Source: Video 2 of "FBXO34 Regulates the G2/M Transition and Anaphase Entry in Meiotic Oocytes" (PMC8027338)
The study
The authors deplete FBXO34 with a morpholino, or overexpress it by mRNA injection, in oocytes from 6-8 week-old ICR mice, and follow meiotic maturation. Oocytes are collected at the germinal vesicle (GV) stage, held there with the inhibitor IBMX, then released by moving them to inhibitor-free medium.

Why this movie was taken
To follow cyclin B1 (CCNB1), the regulatory subunit of maturation promoting factor, in living FBXO34-depleted oocytes; Movie 1 is the control. Oocytes were injected with CCNB1-GFP mRNA, incubated for 2 h and released for confocal imaging. Green is CCNB1-GFP, the only channel; there is one panel, with part of a second oocyte at upper right. The printed clock runs from 0 to about 52 min. The printed scale bar is 30 µm, although the caption says 20 µm; the matching figure gives 10 min intervals, which may not apply to this file. No label in the frames states the treatment; it is taken from the caption and file number.

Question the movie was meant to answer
Where is CCNB1-GFP in an FBXO34-depleted oocyte after release, and does its distribution change over time?

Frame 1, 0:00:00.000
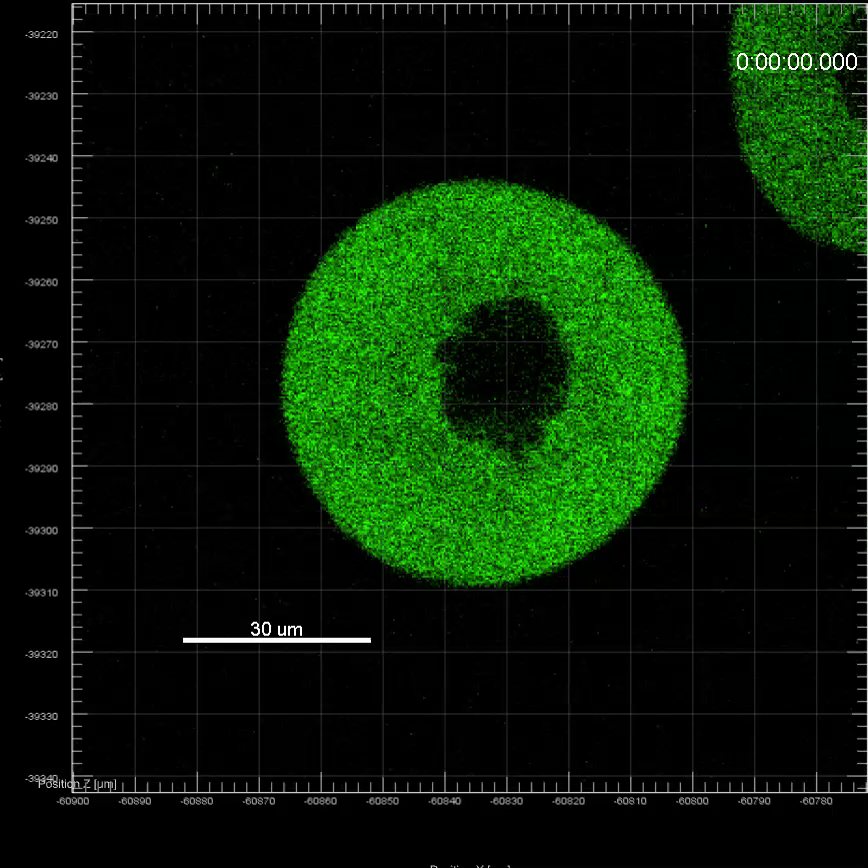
This is a mouse oocyte held in meiotic prophase with its nucleus, the germinal vesicle (GV), probably still intact. In arrested oocytes, high cAMP and PKA activity keep CDK1 inhibited by phosphorylation, while APC/C-Cdh1 limits its partner, cyclin B1. IBMX prolongs the arrest by blocking cAMP breakdown. After release, cAMP falls, CDK1-cyclin B1 (MPF) becomes active, and cyclin B1 normally accumulates in the nucleus shortly before the envelope breaks down. F-box proteins such as FBXO34 usually select substrates for SCF ubiquitin ligases, so the experiment asks whether depleting it disturbs this relocation.

At clock zero, CCNB1-GFP fills the cytoplasm almost evenly and is nearly absent from a compartment about 20–25 µm across, the size expected of a GV. Such strong exclusion suggests an envelope that still separates nucleus from cytoplasm, with CRM1-dependent export, known from other cells, probably outpacing import. The compartment's outline is lobed, with a hazier extension on one side; this could be a folded envelope, organelles beside it or an oblique optical section, and does not by itself show breakdown. The neighbouring oocyte also appears to have a dark interior region, though it is cut off. The injected reporter shows location, not MPF activity.

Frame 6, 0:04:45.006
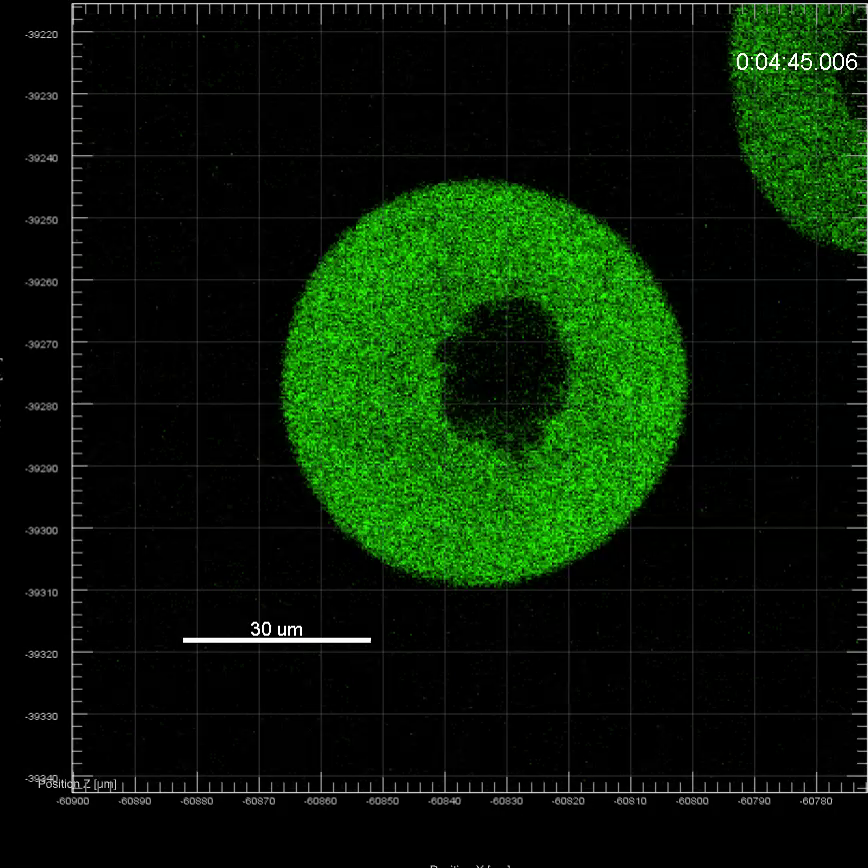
The oocyte shows no visible change over these first 4 min 45 s. CCNB1-GFP still fills the cytoplasm and stays out of the presumed GV, whose lobed outline and hazy extension are the same, so neither nuclear entry nor envelope breakdown can be seen. Even the fine grain of the signal repeats, so these frames are almost certainly one held exposure rather than repeated sampling, and they cannot prove that the oocyte was static.

If the clock does reflect real sampling, the lack of change is expected so early. cAMP must first fall and CDK1 must lose its inhibitory phosphorylation before the envelope can open. In another study, about 55% of control mouse oocytes had broken down their envelope by 1 h after release from IBMX, and about 80% by 2 h (PMC4418673). Cytoplasmic cyclin B1 at this point therefore does not yet distinguish an FBXO34-depleted oocyte from a normal one. The informative test is whether the nucleus fills later.

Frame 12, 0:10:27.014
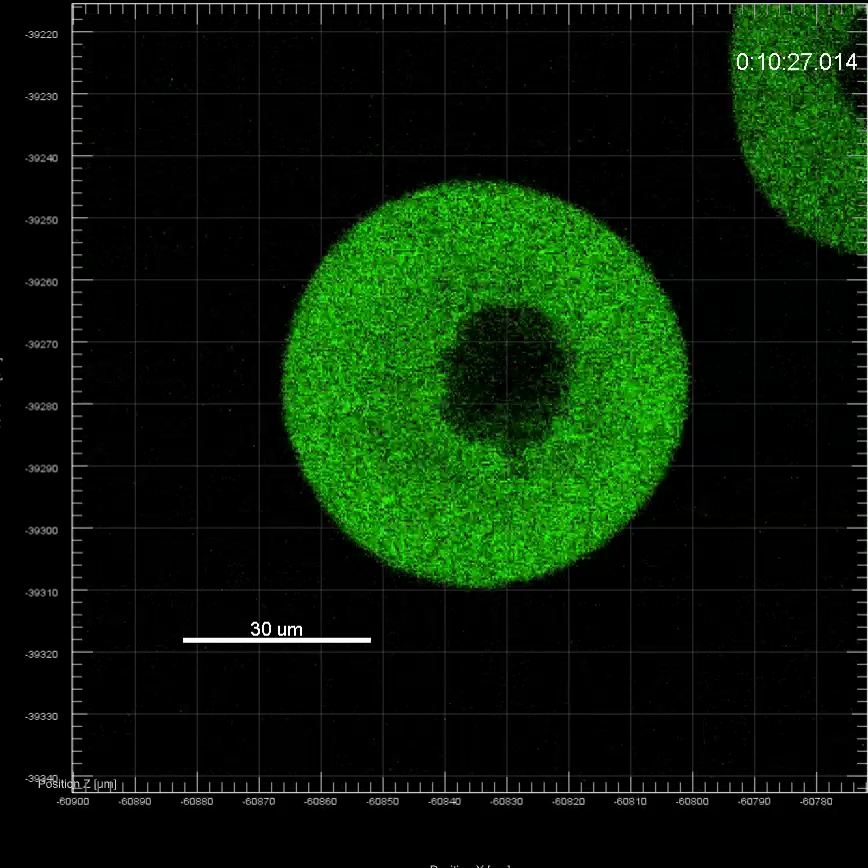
The oocyte still keeps CCNB1-GFP in its cytoplasm about 10 min into the recording, so the presumed GV has not filled with cyclin B1 or visibly opened. Its border has changed shape, though: the side bump has flattened, the main outline is rounder, and the hazy extension is narrower. In other mouse oocytes, cytoskeletal forces make the GV envelope fluctuate over minutes, which could explain this reshaping. A small rotation or focus shift would look similar.

The nuclear interior is slightly brighter, at roughly 13–15% of the cytoplasmic level instead of about 8–9%, while the cytoplasm is almost unchanged. This could be a first trickle of import, or more out-of-focus cytoplasm above and below a slightly shifted section. The signal's grain still matched at 8 min 33 s and is new now, which indicates a held exposure and sampling about every 10 min. The reshaping therefore cannot be timed within that gap. The strong remaining exclusion means nuclear export probably still outweighs import, which is expected this early even without FBXO34 depletion.

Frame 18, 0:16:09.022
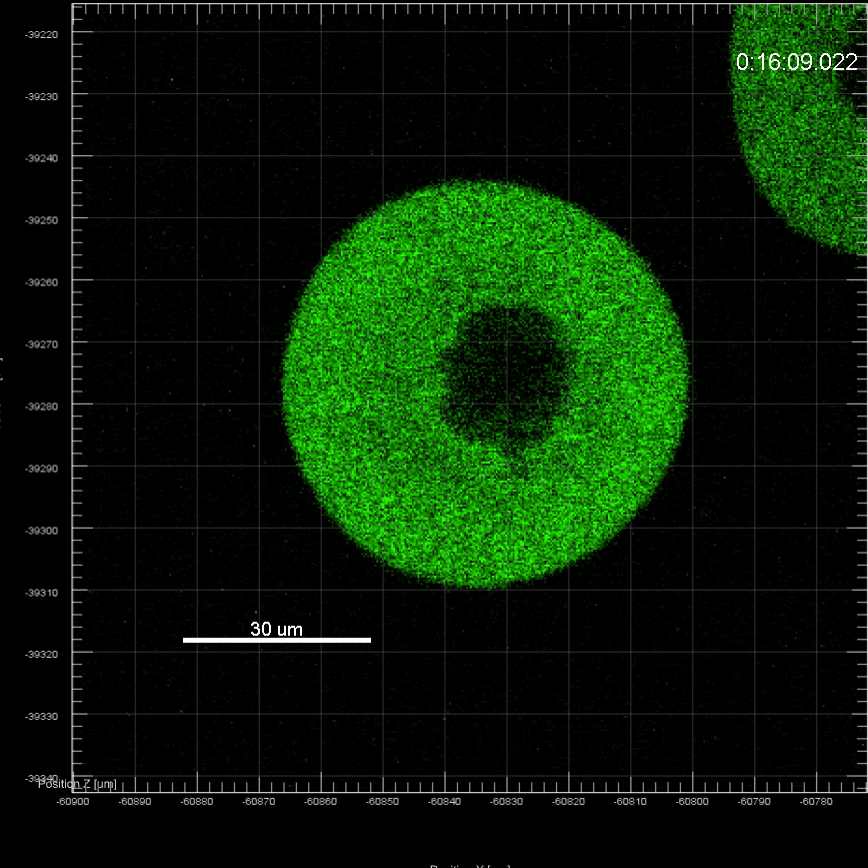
The oocyte shows no visible progress toward nuclear cyclin B1 entry or envelope breakdown between about 10 and 16 min. CCNB1-GFP stays cytoplasmic, and the presumed GV keeps the rounder outline and narrow extension it had at 10 min. The signal's grain repeats through most of this interval, so this is probably one held exposure and adds little independent evidence of stability.

The nuclear interior holds sparse specks, denser than the background outside the cell and at about 15% of the cytoplasmic level. They sharpen early and then stay constant, so nothing shows cyclin B1 being steadily imported during these minutes. The step up from the first exposure is real, however. A little CCNB1-GFP may now be inside the GV, as expected if it shuttles and export is starting to weaken, but out-of-focus cytoplasmic light could produce the same faint signal. Either way, the large difference between cytoplasm and nucleus suggests an intact barrier with export still dominant. It remains too early to attribute this to FBXO34 loss.

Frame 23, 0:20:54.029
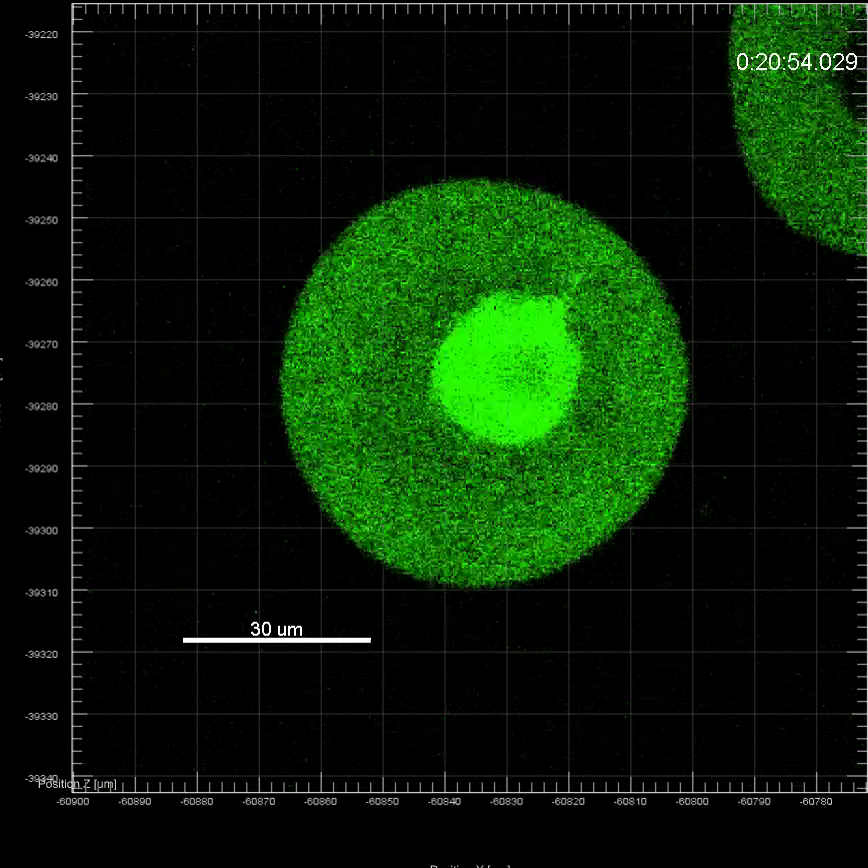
The oocyte has switched from excluding cyclin B1 to concentrating it in the presumed GV. CCNB1-GFP now fills that compartment, mostly at the display's limit, while the cytoplasm is about 14% dimmer all around the cell. The border stays sharp, so the envelope probably still separates the compartments: simple breakdown would tend to even out the signal. A less bright central patch may be a nucleolus, and the border has gained an angular corner.

In other cells, CDK1 and PLK1 phosphorylate cyclin B1 near its export signal, weakening CRM1 export and favouring import. Similar feedback could drive this switch, but MPF activity is not measured. The neighbour's cytoplasm does not dim and its interior stays dark, so the change belongs to this oocyte. The GV is only about 4% of the cell's volume, so it would need more than three times the cytoplasmic concentration to account for all the loss; the display limit hides whether it does, and some destruction remains possible.

With exposures held, entry may have taken up to about 10 min. The control oocyte fills its nucleus in the same interval. If this is the depleted oocyte, FBXO34 loss neither blocks nor visibly delays entry here, though injected cyclin B1 could itself compensate, as it does after loss of another meiotic regulator, CenpH (PMC5394759).

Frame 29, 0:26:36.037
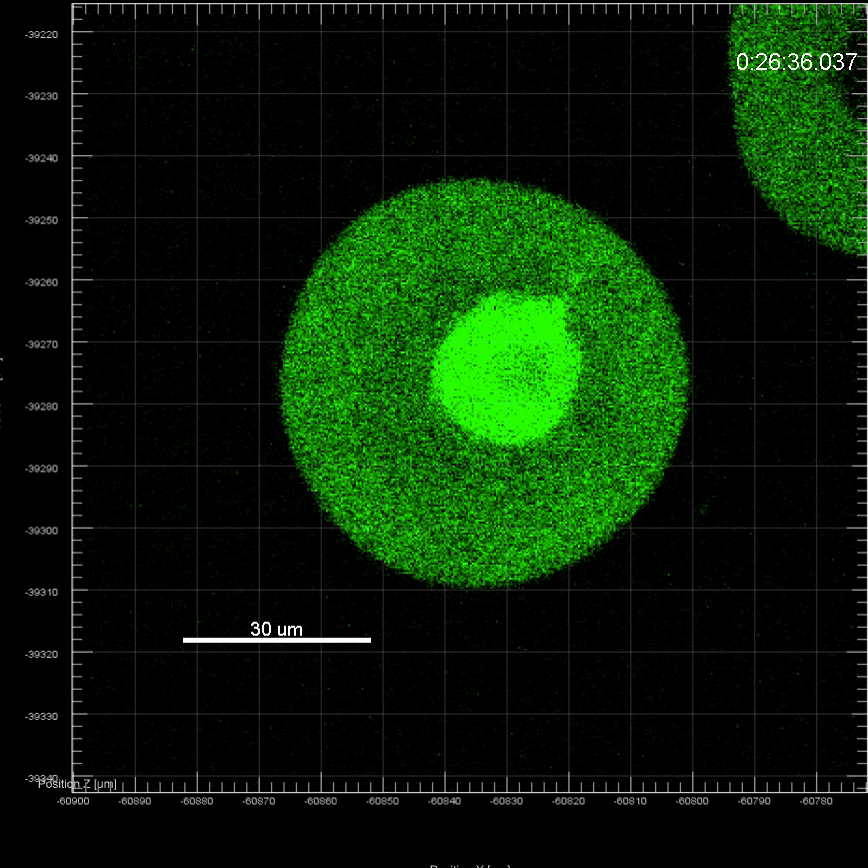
The oocyte shows no further visible step: CCNB1-GFP stays concentrated in the presumed GV, with no sign of envelope breakdown. The signal's grain sharpens early and then repeats, so this is probably one held exposure and does not show that nuclear retention lasted nearly six minutes.

That exposure still argues for a working barrier when it was taken. A soluble protein the size of cyclin B1-GFP, even bound to CDK1, should spread through an oocyte within minutes once the envelope opens, yet the nuclear border remains steep, including around the angular corner. The faint streak beyond that corner could be reporter in an envelope fold or leaking out, but it does not grow.

The dimmer central patch is now clearer. It could be a nucleolus partly excluding cyclin B1, blurred by signal above or below it. Because the rest of the nucleus is near the display limit, further import could go unseen.

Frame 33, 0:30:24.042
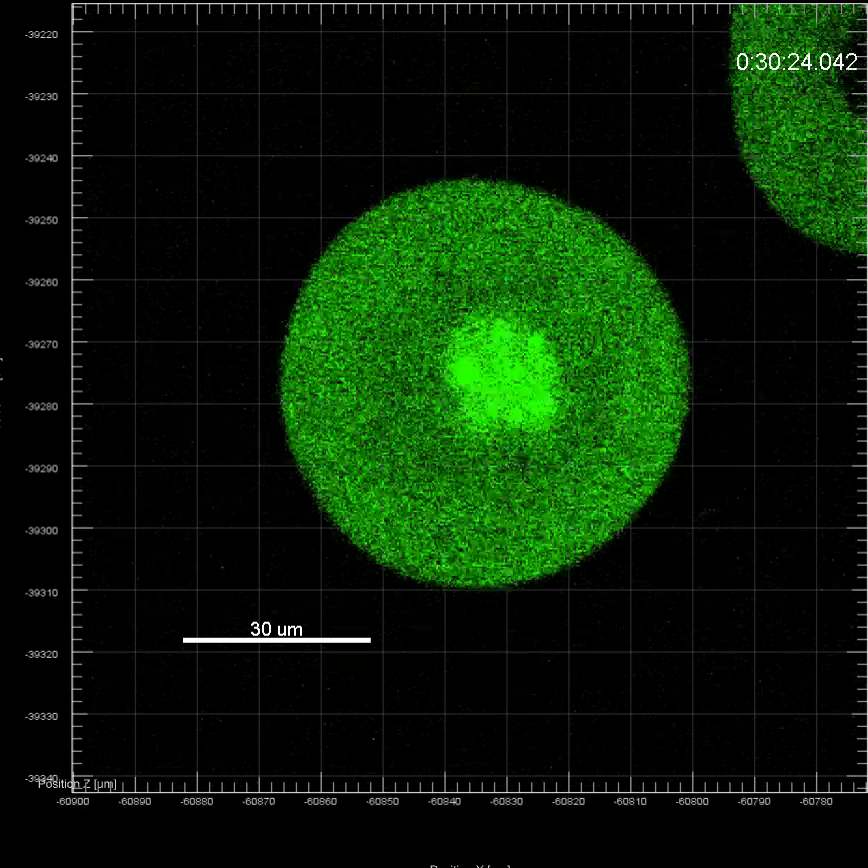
The oocyte is probably breaking down its GV envelope (GVBD), freeing CCNB1-GFP into the cytoplasm. The nuclear signal, about 24 µm across and sharp-edged at 27 min 33 s, is now a patchy remnant roughly 17–18 µm across with a ragged, softer border. The cytoplasm around it is about 2% brighter, while the neighbour's is not. The oocyte's outline is unchanged, so a large focus shift is unlikely.

In other oocytes, CDK1 phosphorylates lamins and pore proteins, which lets the envelope open. Dispersal probably explains the changed shape, but not the whole balance: the cytoplasm has regained only a small part of the 14% it lost when the nucleus filled. The remnant still holds some reporter, and some may have been destroyed. The main APC/C-driven destruction of cyclin B1 in mouse oocytes begins later, in late prometaphase (PMC6416240), but APC/C-Cdh1 can already act earlier.

The remaining clumps may be cyclin B1 bound near condensing chromosomes or early spindle microtubules, but neither is labelled. The control oocyte's GV is still filled and sharp-edged at this clock time. If this is the depleted oocyte, neither nuclear entry nor probable breakdown was blocked or late, though injected cyclin B1 may have helped.

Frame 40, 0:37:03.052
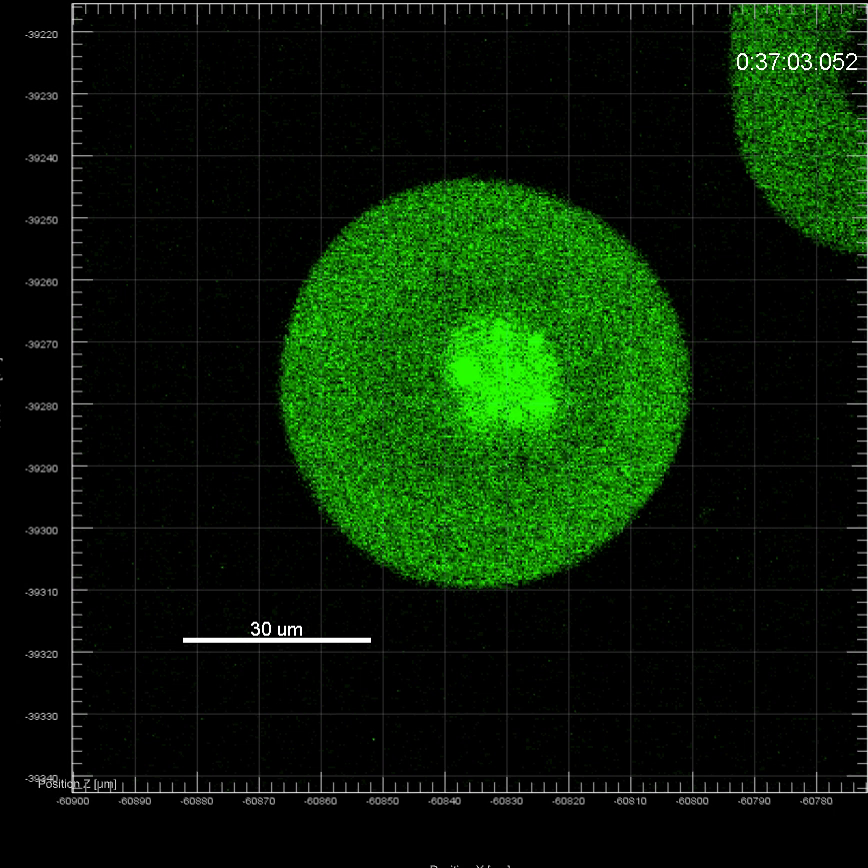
The oocyte shows no further dispersal of CCNB1-GFP: the patchy remnant keeps the same clumps and ragged border throughout. The signal's grain sharpens early and then repeats, so this is probably one held exposure and cannot show that the remnant lasted almost seven minutes.

Freely diffusing cyclin B1-GFP should even out across 20 µm within about a minute of breakdown. Unless the exposure happened to catch that brief moment, something is probably holding the reporter back. It may be bound to condensing chromosomes, kinetochores or microtubule-organizing centres, where cyclin B1 is found in other cells, or trapped by envelope that is only partly open. The slightly dimmer zone around the remnant is not new: the cytoplasm near the GV was already about 15% dimmer than the outer cytoplasm in the first exposure. It could be organelle-rich cytoplasm with less room for soluble protein, or light lost deeper in the cell, and it gives no sign of organelles newly gathering at breakdown.

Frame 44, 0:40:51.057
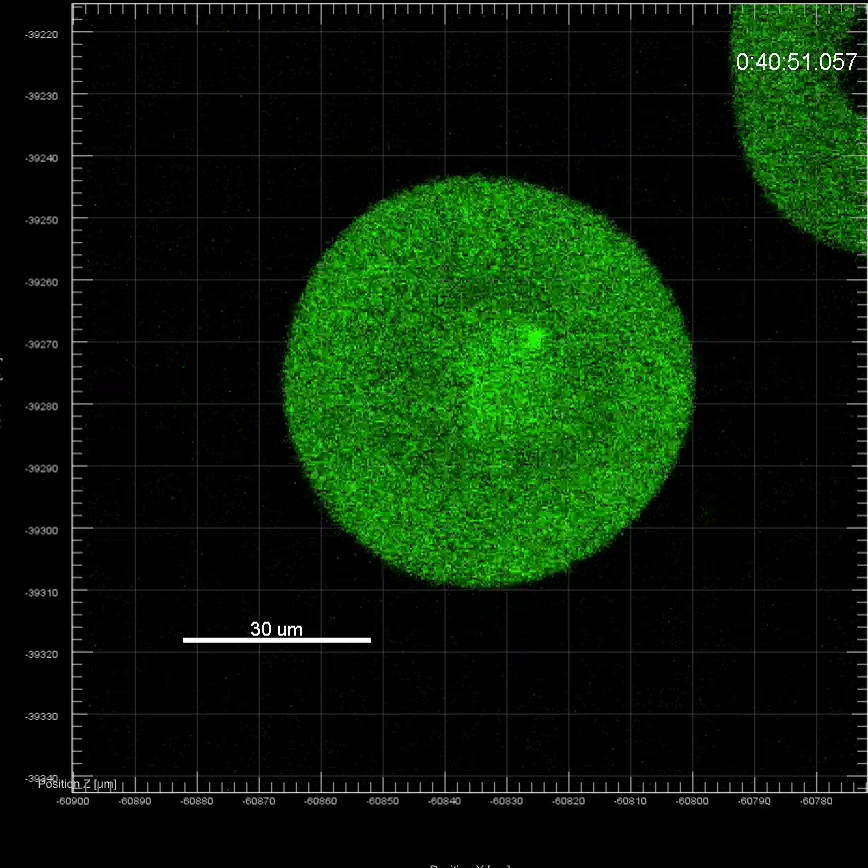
The oocyte has lost most of the remaining CCNB1-GFP surplus from the old GV site, which strengthens the case for GV breakdown. The patchy remnant is still present at 39 min 54 s, but the next exposure shows only a faint central haze and one spot roughly 3 µm across. The cytoplasm neither dims nor brightens measurably, and the neighbour is unchanged with its interior still dark. The remnant occupied only about 2% of the cell's volume, so dilution into the cytoplasm would raise it too little to see. Dilution is the simplest explanation, but local destruction would look the same. The change may have taken up to about 10 min.

Most of the earlier clumps were evidently held only briefly, which favours reporter trapped by a partly open envelope over stable binding to chromosomes. The spot lies within 1 µm of where a smaller clump was, while the brightest clump has vanished. It could be a microtubule-organizing centre, condensed chromosomes or an aggregate of reporter; no marker distinguishes these. The dimmer surrounding zone is no stronger than before.

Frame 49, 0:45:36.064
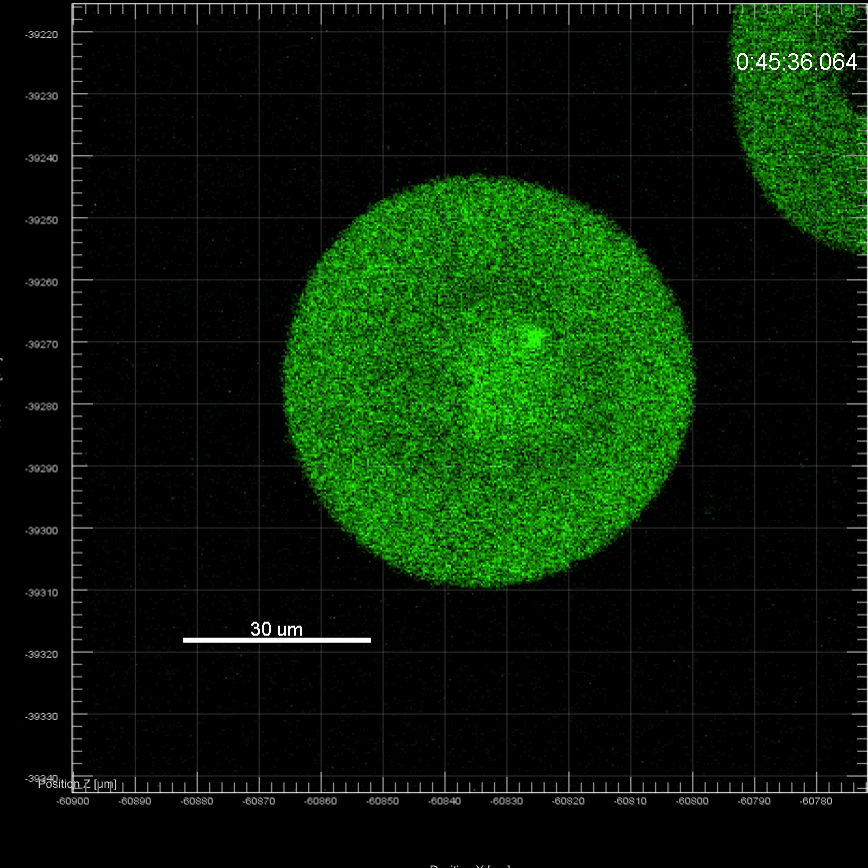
The oocyte shows no further visible redistribution: CCNB1-GFP stays spread through the cytoplasm, with the same central haze and small bright spot. The signal's grain sharpens and then repeats, so this is probably one held exposure and does not measure how long either feature lasts.

The haze is roughly 15–20 µm across, about a quarter brighter than the outer cytoplasm, and lies where the GV was, inside the dimmer zone. Soluble cyclin B1 could look brighter there simply because former nucleoplasm still contains few organelles, while mitochondria and ER leave less room for it in the cytoplasm around. Weak binding to chromosomes or early spindle microtubules is also possible, without markers to separate them.

The neighbour still has a dark interior, consistent with an intact GV that excludes cyclin B1. Oocytes commonly resume meiosis asynchronously, so one oocyte's timing says little about FBXO34 loss.

